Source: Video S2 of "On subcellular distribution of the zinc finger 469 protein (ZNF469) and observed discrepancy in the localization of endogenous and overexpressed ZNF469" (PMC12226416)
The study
The authors examine the expression and location inside cells of ZNF469, a very large zinc finger protein linked to Brittle Cornea Syndrome, using antibodies in several human cell lines and plasmids that express the protein with or without a fluorescent tag.

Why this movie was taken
To follow the overexpressed protein over time in living interphase cells. HEK293 cells stably express full-length human ZNF469 with AcGFP at its C-terminal end; green shows where this fusion protein is. The caption calls the green spots nuclear foci. No other marker is described, so nuclear and cell outlines are not separately labelled. Widefield microscope, 20x objective, 37 °C and 5% CO2; the methods state overnight imaging with one image every 15 min. No clock or scale bar is visible in the first and last frames. These differ in framing and apparently in the cells shown, so the file may join more than one clip; this is unsure.

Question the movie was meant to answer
How does the green signal in interphase cells behave over time, if it changes at all?

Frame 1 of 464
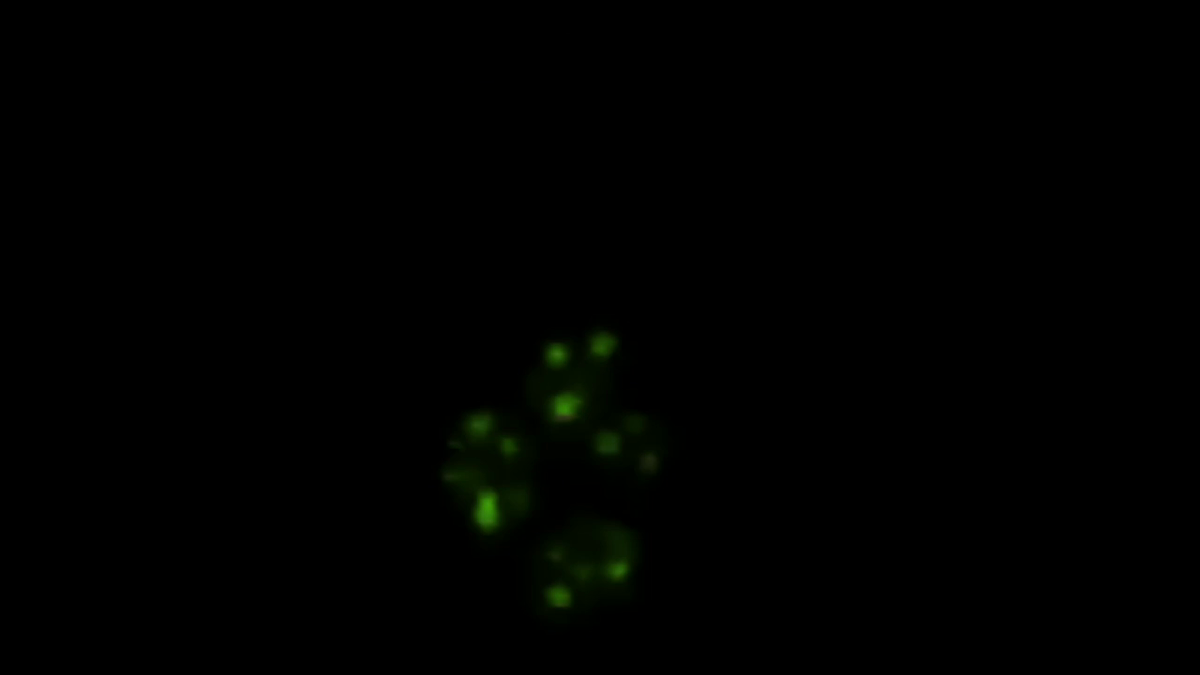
These HEK293 cells make full-length human ZNF469, a C2H2 zinc finger protein of nearly 4,000 amino acids, fused to AcGFP. ZNF469 is thought to regulate genes for collagen and other extracellular matrix proteins, and its loss thins the cornea in Brittle Cornea Syndrome. A protein like this would be made in the cytoplasm, imported into the nucleus, and held there by binding DNA, RNA or other proteins, or by condensing with itself. The movie asks whether its foci last through interphase or move, merge, dissolve and re-form.

At the start, the fusion protein is already concentrated in foci. They fall into about four groups of roughly three to five, each within a faint haze that probably marks one nucleus and a more dilute pool of the protein. Without a nuclear marker, that assignment rests on the grouping and the caption. Foci differ in brightness even within a group, so the protein is shared unequally among them, although widefield focus also contributes. The elongated bright focus in one nucleus could be a single body or two touching ones. Condensates, accumulation at particular nuclear sites, and aggregates caused by overexpression all remain possible; a still frame cannot separate them.

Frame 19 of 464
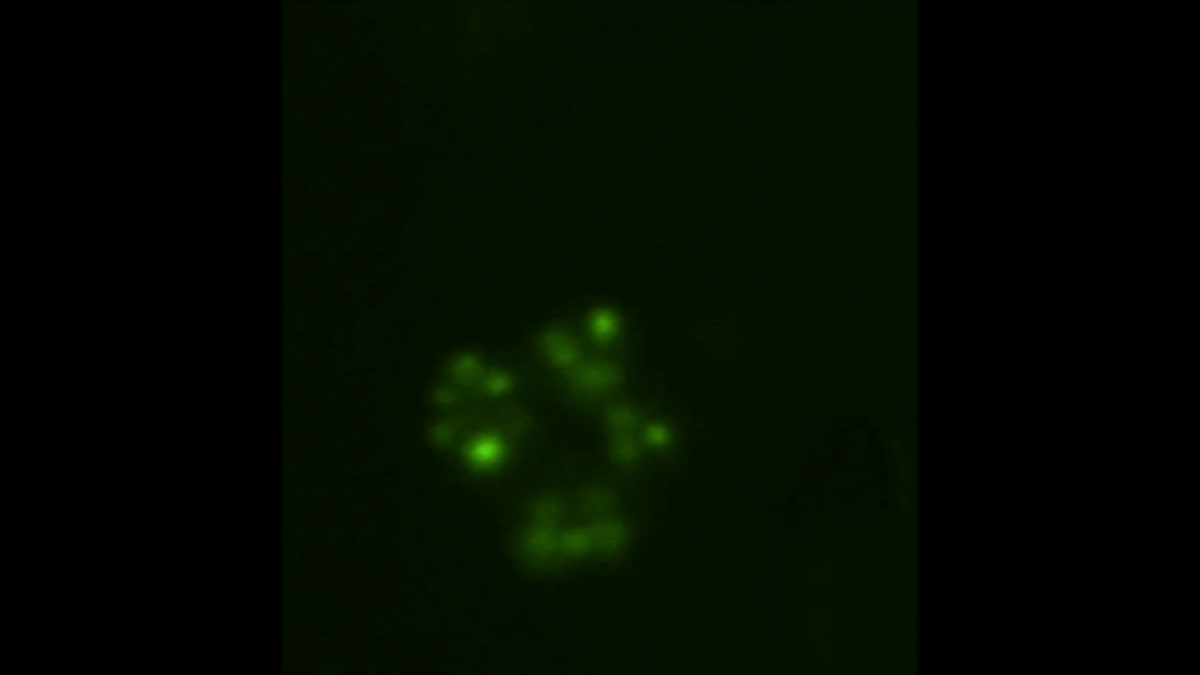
The ZNF469 fusion protein stays in foci while those foci shift within the nuclei. All four groups persist over about three new images, probably some 45 minutes at the stated interval, so the protein seems stably held rather than rapidly dispersing. In the uppermost nucleus the foci change their spacing and angle, which whole-nucleus rotation, chromatin movement or both could produce.

The elongated bright focus in the left-hand nucleus becomes compact and round. Two touching bodies fusing and relaxing, as liquid-like condensates do in other systems, would look like this, but so would an elongated body turning end-on. The right-hand group argues for caution: two of its three foci seem to join, then three are distinguishable again, so overlap in projection can mimic fusion.

The lowest group softens into broad patches. Because individual foci elsewhere stay sharp, this probably reflects nuclei moving in depth, though partial dispersal remains possible. The whole background also rises, so brightness cannot report protein amount here.

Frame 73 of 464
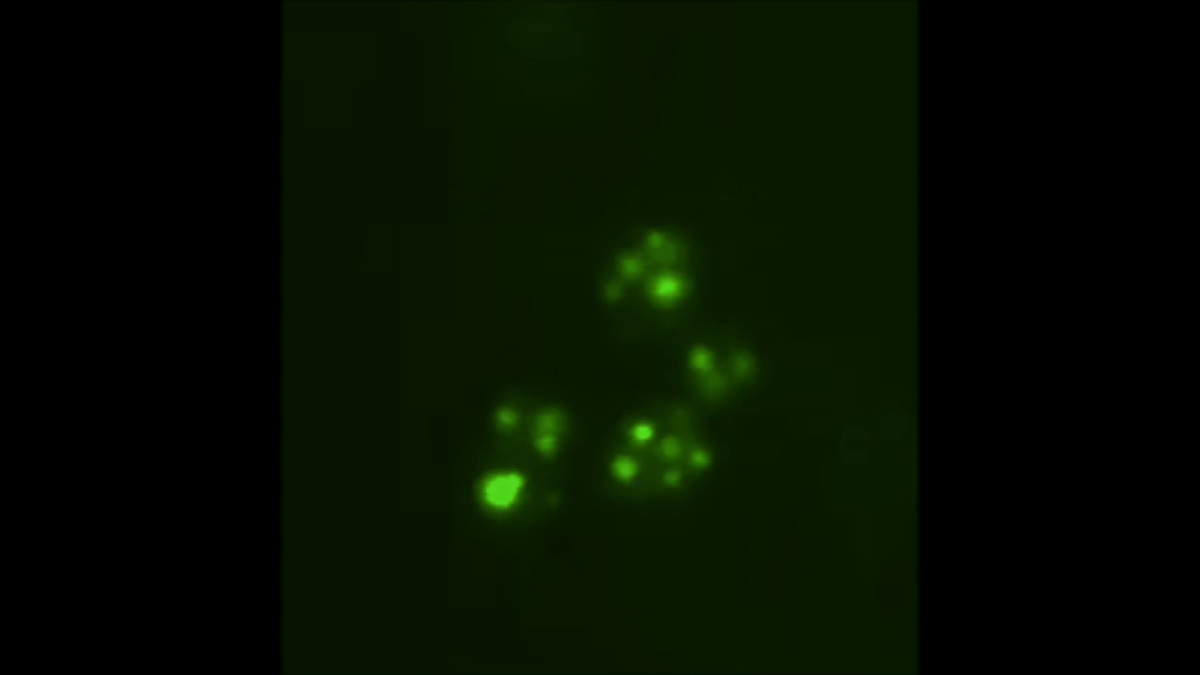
The fusion protein most likely remains in foci throughout this interval, probably about two hours, even though all four groups blur into haze midway. Loss of focus explains this better than dissolution, because sharp foci return in all four groups from one image to the next. The blurring is staggered: the lowest and right-hand nuclei soften first and the left-hand nucleus's dominant focus last, as nuclei at different depths would. The summed signal stays within about 10%, so protein is not lost, although dispersal inside the nuclei would also conserve it. Individual foci cannot be followed through the blur, so some exchange or re-formation could be hidden. The lowest group returns with about six distinct foci, weakening the earlier suggestion that it was partly dispersing.

The cells meanwhile rearrange: the uppermost nucleus draws away from the left-hand one, while the lowest moves up beside the right-hand one. Foci also change their layout within nuclei, consistent with rotation plus chromatin movement.

The dominant focus is round on refocusing, then acquires a side lobe. A smaller body may be docking or fusing, but overlap or saturation could look similar. Four groups remain, with no visible division.

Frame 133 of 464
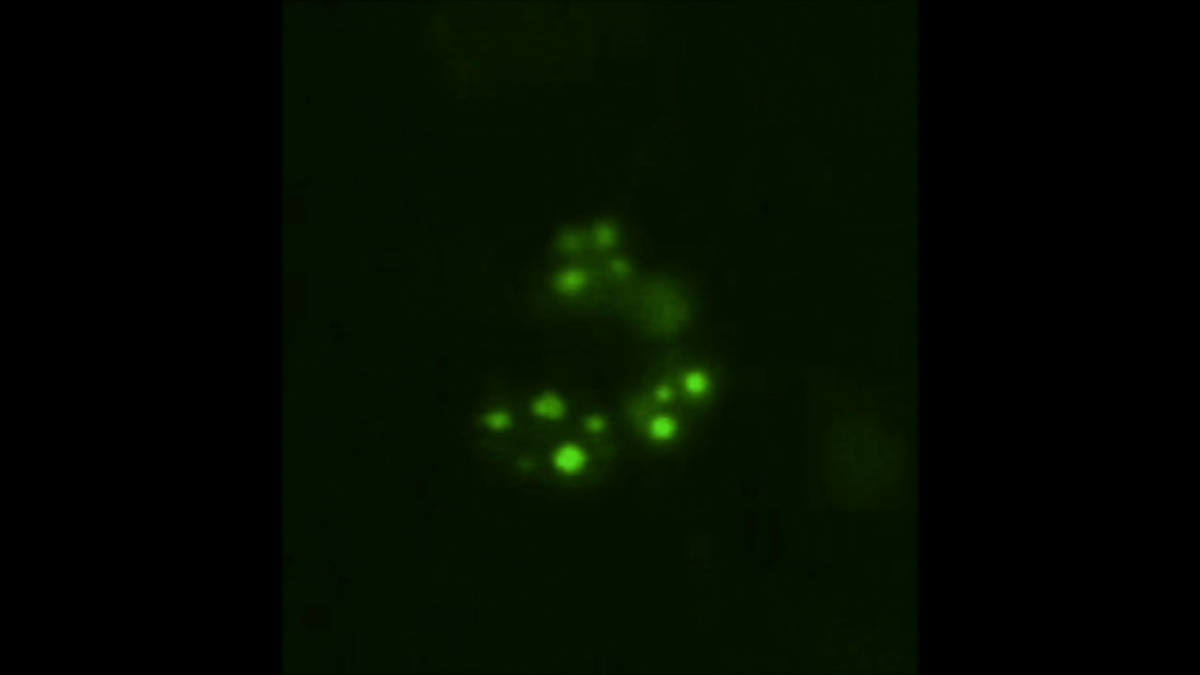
The fusion protein stays in foci in three of the four nuclei over roughly another two and a half hours, and some foci may be merging. In the lowest nucleus, about six foci give way to elongated bodies and compact ones in turn, ending as three compact foci and a faint patch. Pairwise fusion followed by rounding fits that sequence, although overlap or foci leaving the focal plane could also lower the count. The left-hand nucleus's dominant focus loses its side lobe early, as if it had absorbed a neighbour, but it later stretches and rounds again, so turning of a non-spherical body remains possible.

The right-hand nucleus differs: its foci blur into haze while the lowest nucleus beside it stays sharp, which a field-wide focus shift cannot explain. About three separate foci then reappear in it for one image, before fading again to one focus and finally a broad patch. Their prompt return in a similar arrangement favours a cell rising and sinking through the focal plane, although dispersal and re-formation within 15 min are not excluded.

The left-hand nucleus's foci turn as a set, suggesting nuclear rotation, and it draws closer to the lowest one.

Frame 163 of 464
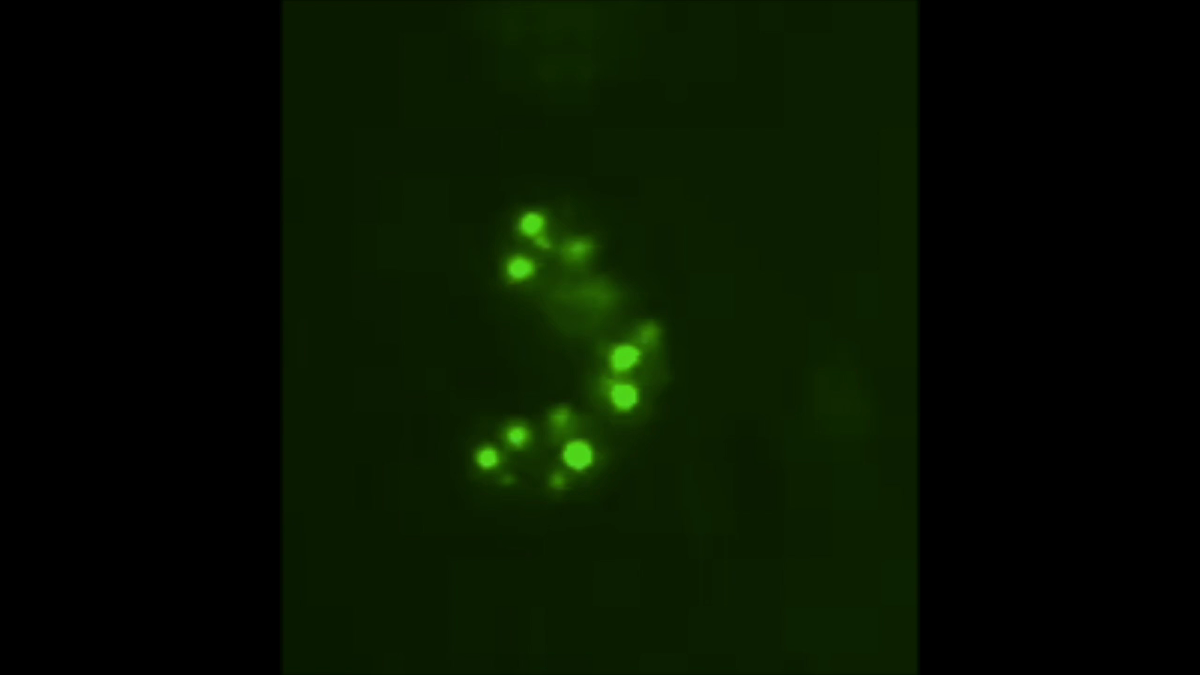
The fusion protein continues to gather into fewer, rounder bodies over roughly 75 minutes, the clearest hint yet that foci can fuse. In the nucleus earlier called the lowest, the small middle focus closes on the larger upper one, which then elongates and nearly rounds up over the following images. The uppermost nucleus shows a similar order: two top foci form a bar, then one compact body with a small neighbour. Contact, elongation and rounding suit liquid-like condensates, but rotation could align foci in projection. The late faint focus beside the first merged body may be emerging from depth, so focus counts alone do not prove fusion.

The right-hand nucleus has not regained sharp foci. Its haze spreads and shifts toward the uppermost nucleus, so dispersal and displacement out of focus both remain possible.

The left-hand nucleus keeps its dominant focus while its smaller foci rearrange around it. The final overall brightening includes the background, so it does not show new protein.

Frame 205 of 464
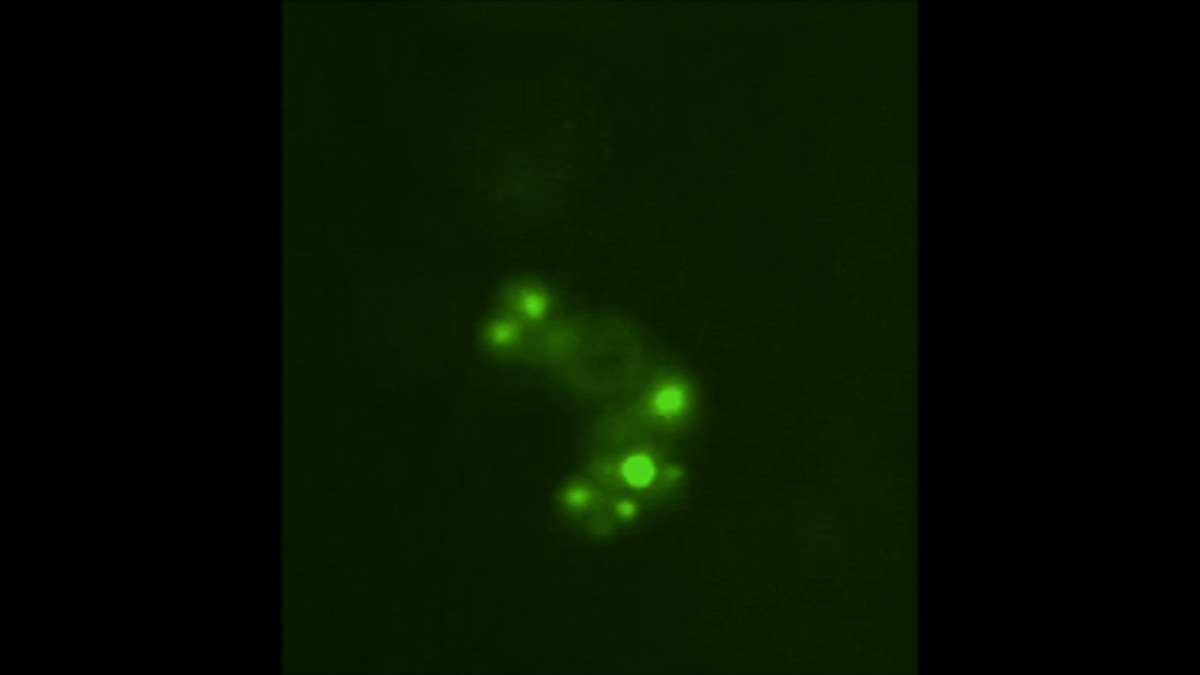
The fusion protein's two bright foci in the nucleus earlier called the lowest now appear to coalesce, the strongest evidence yet for liquid-like fusion. Over roughly 45 minutes they draw together, their spacing falling by about a quarter, yet they are still clearly separate. In the next image they are one larger oval body elongated along roughly their former axis, which looks more compact and rounded over the following 45 minutes. Joining therefore takes no more than one image, about 15 min, and contact itself is not caught; relaxation is harder to time because focus softens. Alignment in depth is less likely since the pair does not separate again, but it is not excluded.

In the uppermost nucleus, the small neighbour becomes a clearly separate focus, so the earlier apparent merger there may have been overlap; it then touches the top focus again as a short bar and is no longer distinct from it at the end. The left-hand nucleus keeps its round dominant focus apart from its smaller ones, so contact, not mere proximity, may limit fusion.

The right-hand nucleus's haze thins into a faint ring around a darker centre. Dispersed protein excluded from that region would fit, as would a defocused cell. The nuclei pack closer together, without visible division.

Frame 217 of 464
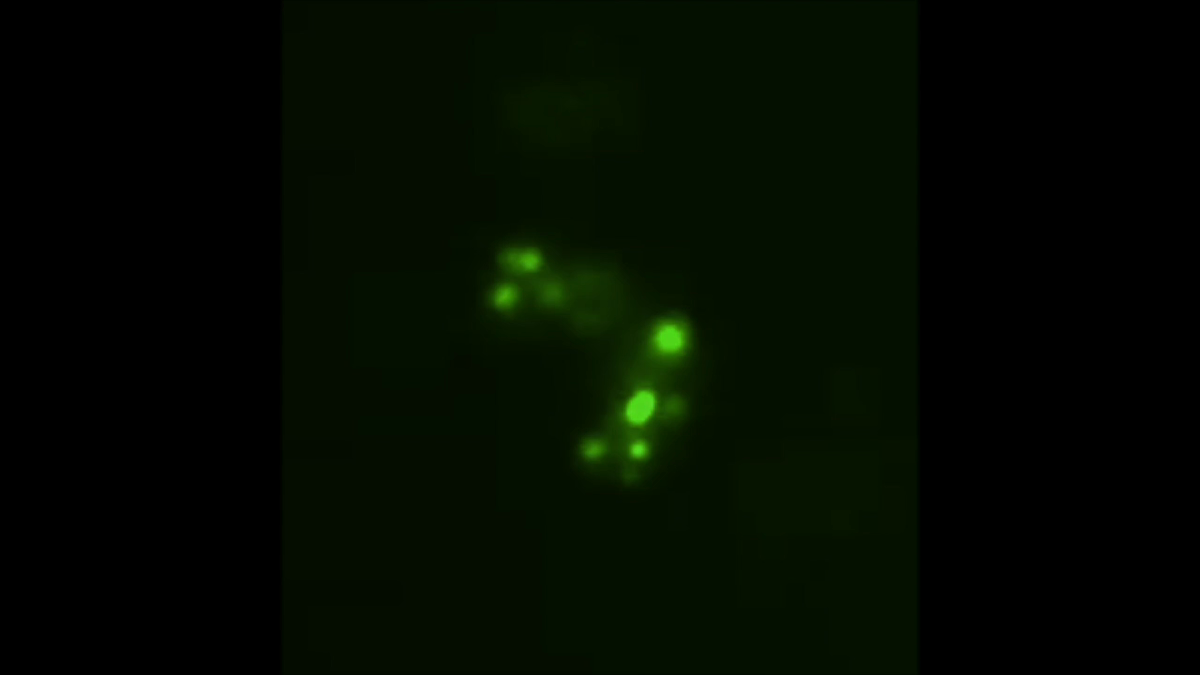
The fusion protein's merged body in the nucleus earlier called the lowest stays single and becomes rounder over probably half an hour. Its failure to split again supports fusion followed by relaxation, as surface tension would drive in a liquid-like condensate.

The left-hand nucleus shows why shape alone is weak evidence: its dominant focus is nearly round, then becomes a tilted oval, yet the smaller bright foci around it all remain. No clear partner is used up, so the body may be non-spherical and turning, although it could have met a focus hidden above or below it.

In the uppermost nucleus the top focus resolves into two touching lobes, further weakening the earlier reading of a completed merger there. Between this nucleus and the right-hand ring, a diffuse patch sharpens into a faint focus. Its owner is unclear, but this favours a focus moving in depth over permanent dispersal. The ring looks smaller, but the background also darkens, so protein loss cannot be inferred.

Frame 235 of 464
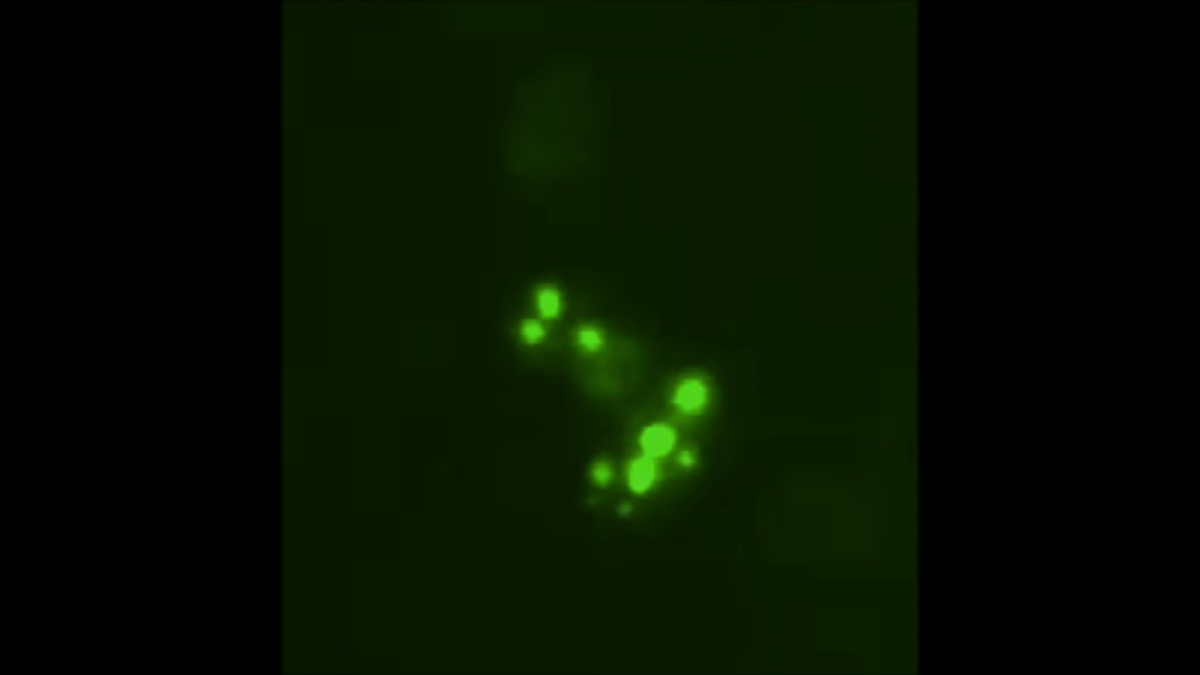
The fusion protein is probably still coalescing over about 45 minutes, with two nuclei at different stages. In the uppermost nucleus, two touching lobes become a short bar and then a compact oval, again the order expected of fusing, relaxing droplets. This pair looked merged before and then separated, so rotation remains a real alternative.

In the left-hand nucleus, faint material appears between the dominant focus and the small one below it, forms a short chain, and gives way to one large elongated body against the dominant focus. The small focus has probably joined bodies that moved into focus. The last image is brighter overall, background included, so some of the apparent growth and contact may be glare. A narrow waist still separates the two large bodies, so they have not fully fused.

The formerly diffuse focus beside the right-hand nucleus's haze sharpens abruptly while the haze stays blurred, supporting movement in depth for that focus but not settling the haze. The earlier merged body remains single.

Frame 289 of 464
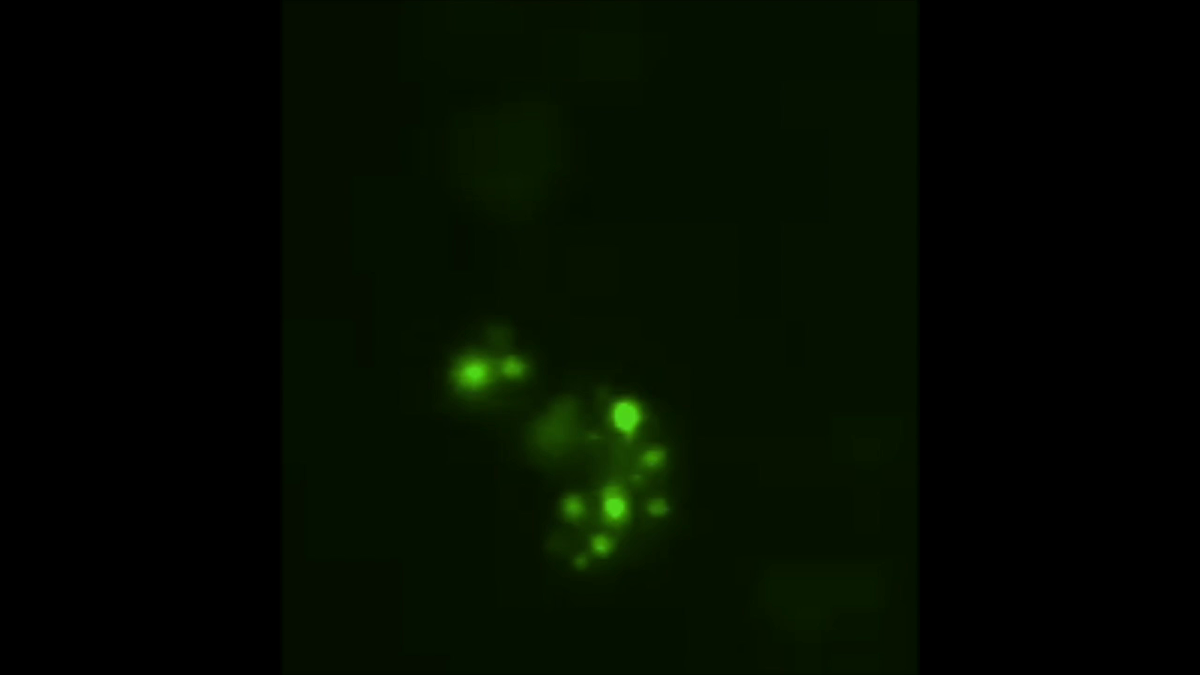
The fusion protein shows opposite behaviour in two nuclei over probably about two hours. In the left-hand nucleus, the earlier contact between the two large bodies was not fusion, as they separate promptly. They touch again as a chain, which branches and, within about half an hour, gives way to roughly ten small foci. In the next image one compact, bright, round body stands among smaller ones, near where the lower body lay. The lower body may therefore have persisted while the upper, formerly dominant one broke up or partly dissolved. Field-wide defocus cannot explain this, because the merged body in the adjacent nucleus stays single and sharp. Nuclear rotation that tilts bodies behind one another could, given how fast a compact body returns. No division is visible.

The uppermost nucleus instead gains support for fusion: two separate foci join into a pear-shaped body and become one large, nearly round body within an image or two, at unchanged background. The formerly diffuse focus moves around with them, so it probably belongs to that nucleus; it touches the merged body for two or three images, without being absorbed, and separates again by the end. The merged body blurs late, probably because it leaves the focal plane.

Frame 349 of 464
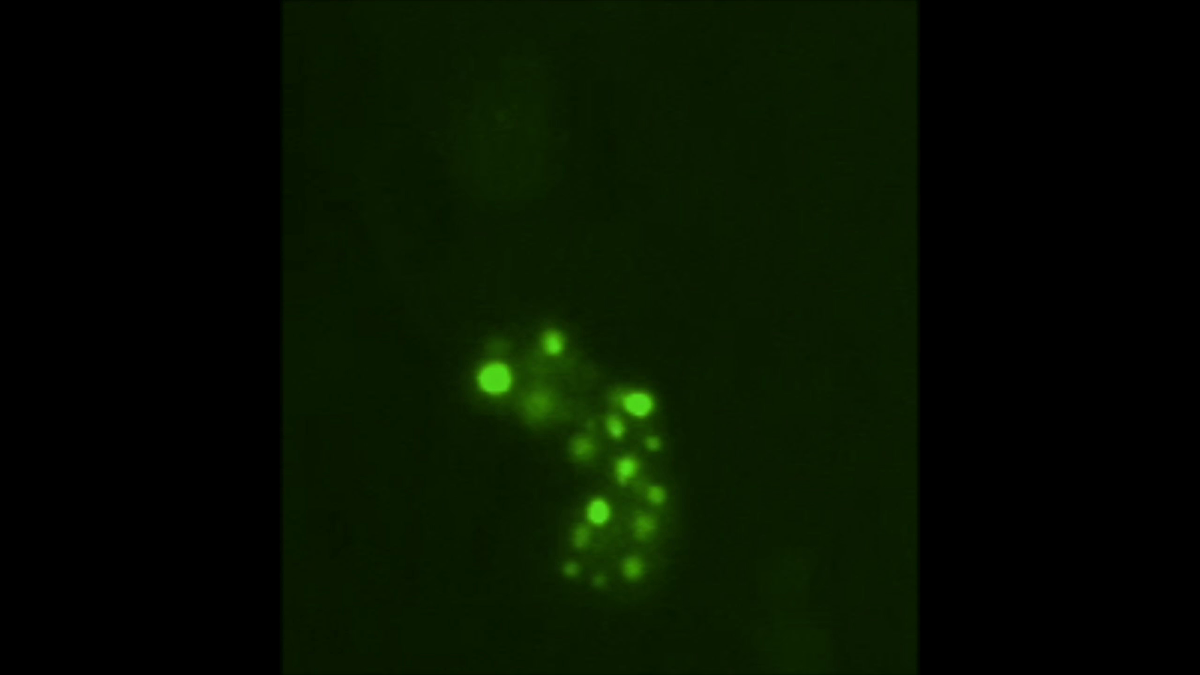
The fusion protein remains in foci for probably another two hours or more, but contact between them does not reliably end in fusion. In the left-hand nucleus, now the lowest of the cluster, the brightest focus sends out a streak, becomes two touching, dimmer bodies, and these drift clearly apart. Fission would look like this, but so would two stacked bodies turning side by side, which fits the repeated joining and parting seen earlier.

In the uppermost nucleus, the large oval and its neighbour touch, then separate. If these are condensates, their surfaces may resist merging, or chromatin may hold them apart.

The earlier merged body above the lowest nucleus stays single, still the best case for completed fusion, although its long axis changes. More small foci appear beside it; they could be newly assembled or rising into focus. The right-hand nucleus's haze fades, then leaves a smaller blurred patch, so dispersal remains unsettled. The last image brightens overall, background included, so its brighter foci do not show protein accumulation.

